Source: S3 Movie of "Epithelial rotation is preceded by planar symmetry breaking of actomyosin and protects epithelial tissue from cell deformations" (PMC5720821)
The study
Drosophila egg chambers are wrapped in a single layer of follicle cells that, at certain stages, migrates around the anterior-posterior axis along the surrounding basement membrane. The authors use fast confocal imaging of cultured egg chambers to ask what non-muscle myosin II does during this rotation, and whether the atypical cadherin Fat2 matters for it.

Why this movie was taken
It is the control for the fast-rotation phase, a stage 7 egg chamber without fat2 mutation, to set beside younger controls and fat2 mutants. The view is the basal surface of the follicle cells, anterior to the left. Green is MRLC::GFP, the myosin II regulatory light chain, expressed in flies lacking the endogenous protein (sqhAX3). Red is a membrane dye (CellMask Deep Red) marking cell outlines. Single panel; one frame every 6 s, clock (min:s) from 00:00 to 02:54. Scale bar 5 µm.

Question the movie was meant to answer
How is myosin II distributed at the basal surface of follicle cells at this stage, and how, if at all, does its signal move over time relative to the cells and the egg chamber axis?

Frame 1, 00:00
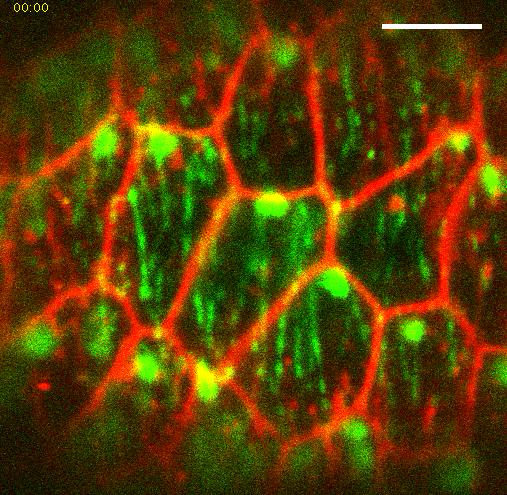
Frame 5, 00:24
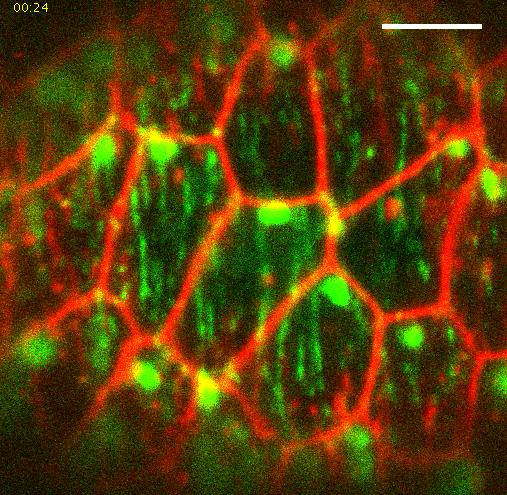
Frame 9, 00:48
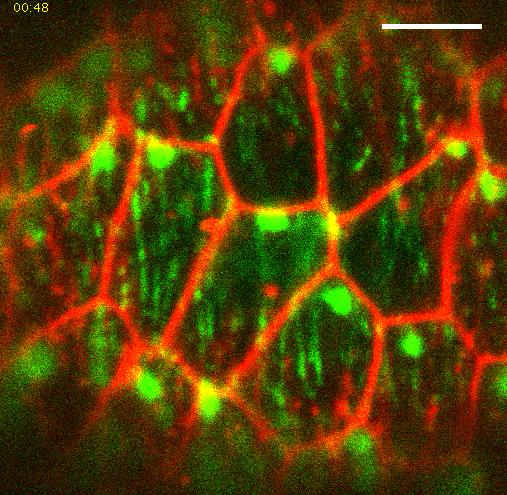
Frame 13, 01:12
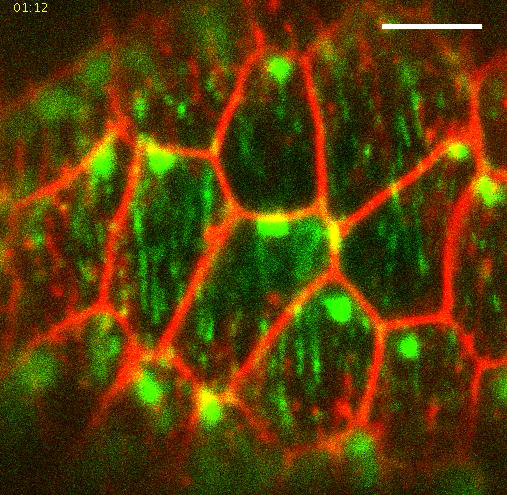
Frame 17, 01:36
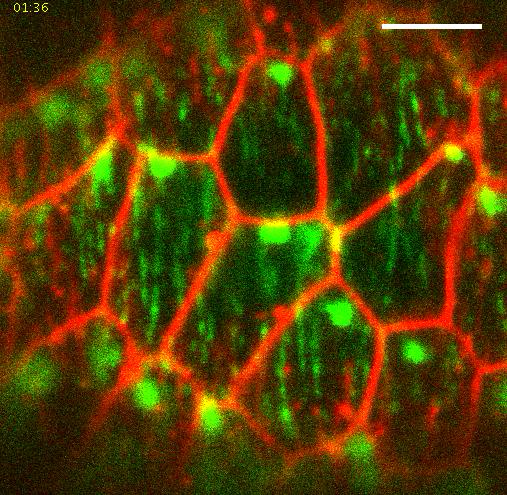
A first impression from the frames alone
Rear myosin bodies let go of the trailing border and creep forward inside their cells. At 00:00 the bodies in these three cells abut their rear membranes. By 02:54 each is separated by a clear gap, widest in the cell ahead (about 1 µm gained) and about 0.4-0.5 µm in the other two, opening mostly after 01:36. The body in the posterior cell already stands off its border at 00:00 and keeps roughly that distance, which hints at a preferred standoff (guess). The background does not mention such bodies. Forward transport on actin, inertia-like lag as the border slows, or detachment of a cytoplasmic aggregate could all explain it. A cell front that keeps pulling while the rear stalls would also fit.

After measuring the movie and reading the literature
Rear myosin clumps separate from back edge
In one fly egg chamber, 7 of 10 bright myosin clumps tracked at the back of migrating cells drew 0.2-0.9 µm further from the back edge within three minutes while rotation slowed, but a change of focus could explain part or all of it and no link to slowing could be shown.

The test that would settle this, a z-stack, cannot be run, and the test that linked the gap to slowing came out negative: across ten bodies, local slowing does not predict gap change (rho 0.18, p=0.63).

What is seen is real in the image plane. Seven of ten bodies in this one egg chamber draw further from their rear membrane by 0.22-0.87 µm; two draw closer and one stays. The three cells named by the first reader all widen: central 0.39 to 0.77 µm, anterior neighbour 0.50 to 0.72, cell ahead 0.93 to 1.80, with frame noise of 0.05 µm or less. Two details fail. The cell ahead opens early, and the posterior comparison cell also widens, by 0.38 µm, so nothing supports a preferred distance.

The chamber slows meanwhile: mean rear speed falls from 0.76 to 0.33 µm/min, bodies from 0.81 to 0.56. In the two cells whose fronts were tracked the front slows too, which argues against a front that pulls away from a stalled rear. In only one of those two does the body gain on the front.

Three causes stay open. Focus is now the first. The rear membrane narrows in all seven widening cells and broadens in two of the other three; in two cells width and gap are almost perfectly anticorrelated. Across cells, however, no focus proxy predicts gap size, and three widening cells show little link. Second, the dots may leave the rear as movement fades. Stalled CK-666 and Latrunculin chambers have dots away from the border, but drugs may act directly, and the negative correlation test counts against it. Third, dot position may simply vary: S1C Fig shows stage 7 control cells with dots well inside them.

The source paper is the nearest known work. It reports these dots at the lagging end in fast rotation and towards the centre after CK-666. The control row of Fig 4A appears to show the anterior-neighbour cell of this movie to 320 s, with the dot clear of the rear late on, uncommented in the passages and legend read. Figs 1-4 and S1-S5 were all opened; none plots large-dot position over time.

What remains new is small: the measurement in ten bodies and its coincidence with slowing. Mechanism is untested. Z-stacks and tracking in several untreated chambers would separate focus, slowing and ordinary variation.

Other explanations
(c) Ordinary variation of dot position in rotating cells, about 30%. For: mixed signs and timing; no correlation with slowing; S1C Fig shows large dots standing well inside stage 7 control cells. Against: 7 of 10 in one sense.
(d) Front pulls while rear stalls: about 3%. Tested in 2 cells only; fronts slow too (C 0.73 to 0.21, T 0.81 to 0.39 µm/min).
(e) Bleaching or thresholding: about 2%. Saturated pixels fall 2203 to 1267 and most body areas shrink 10-30%, but centroids were used and C's shrinkage gives only about 0.07 µm of edge retreat.
Inertia is negligible at this scale (established knowledge). Active transport along actin is untested: no F-actin marker, and my speckle correlation gave only 0-1 px/frame.

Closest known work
PMC5720821 (opened; source, nearest): same bodies and movie, rear in rotation, central or displaced when drugs stall it; Fig 4A displays the separation in one cell without comment. Left as new: only the measurement in 10 bodies (7 widening) and the coincident slowing.
PMC12424739 (opened, passages): Fat2 polarises to trailing edges as motion begins and is uniform when migration is blocked; no myosin dots in passages read.
PMC9576270 (opened, word search): Fat2-WAVE; no myosin-dot result found.
PMC6555532 (opened, passages): polarised dPix lost after rotation ends; no rear myosin bodies in passages read.
PMC4759631, PMC5865161 (abstract openings only): basal myosin oscillations.

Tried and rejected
Preferred standoff in P: rejected (+0.38 µm). Stalled rear with pulling front: against it in 2 of 2 fronts tracked. Bleaching and green overlap: insufficient. Gap change against local slowing: no correlation (rho 0.18, p=0.63). Gap change against position in field: none (p 0.28-0.58). Focus proxies across bodies: none significant, but within-cell width tracks gap closely in C and P, so focus is not rejected. Correction: an earlier version called membrane width at C flat; the repeat measurement gives -1.1 px with rho -0.99. Streak speed correlation cannot resolve fast speckles. Stalled-movie segmentation is rough (one cell leaked), former direction unknown. Six literature searches found no report of the separation.

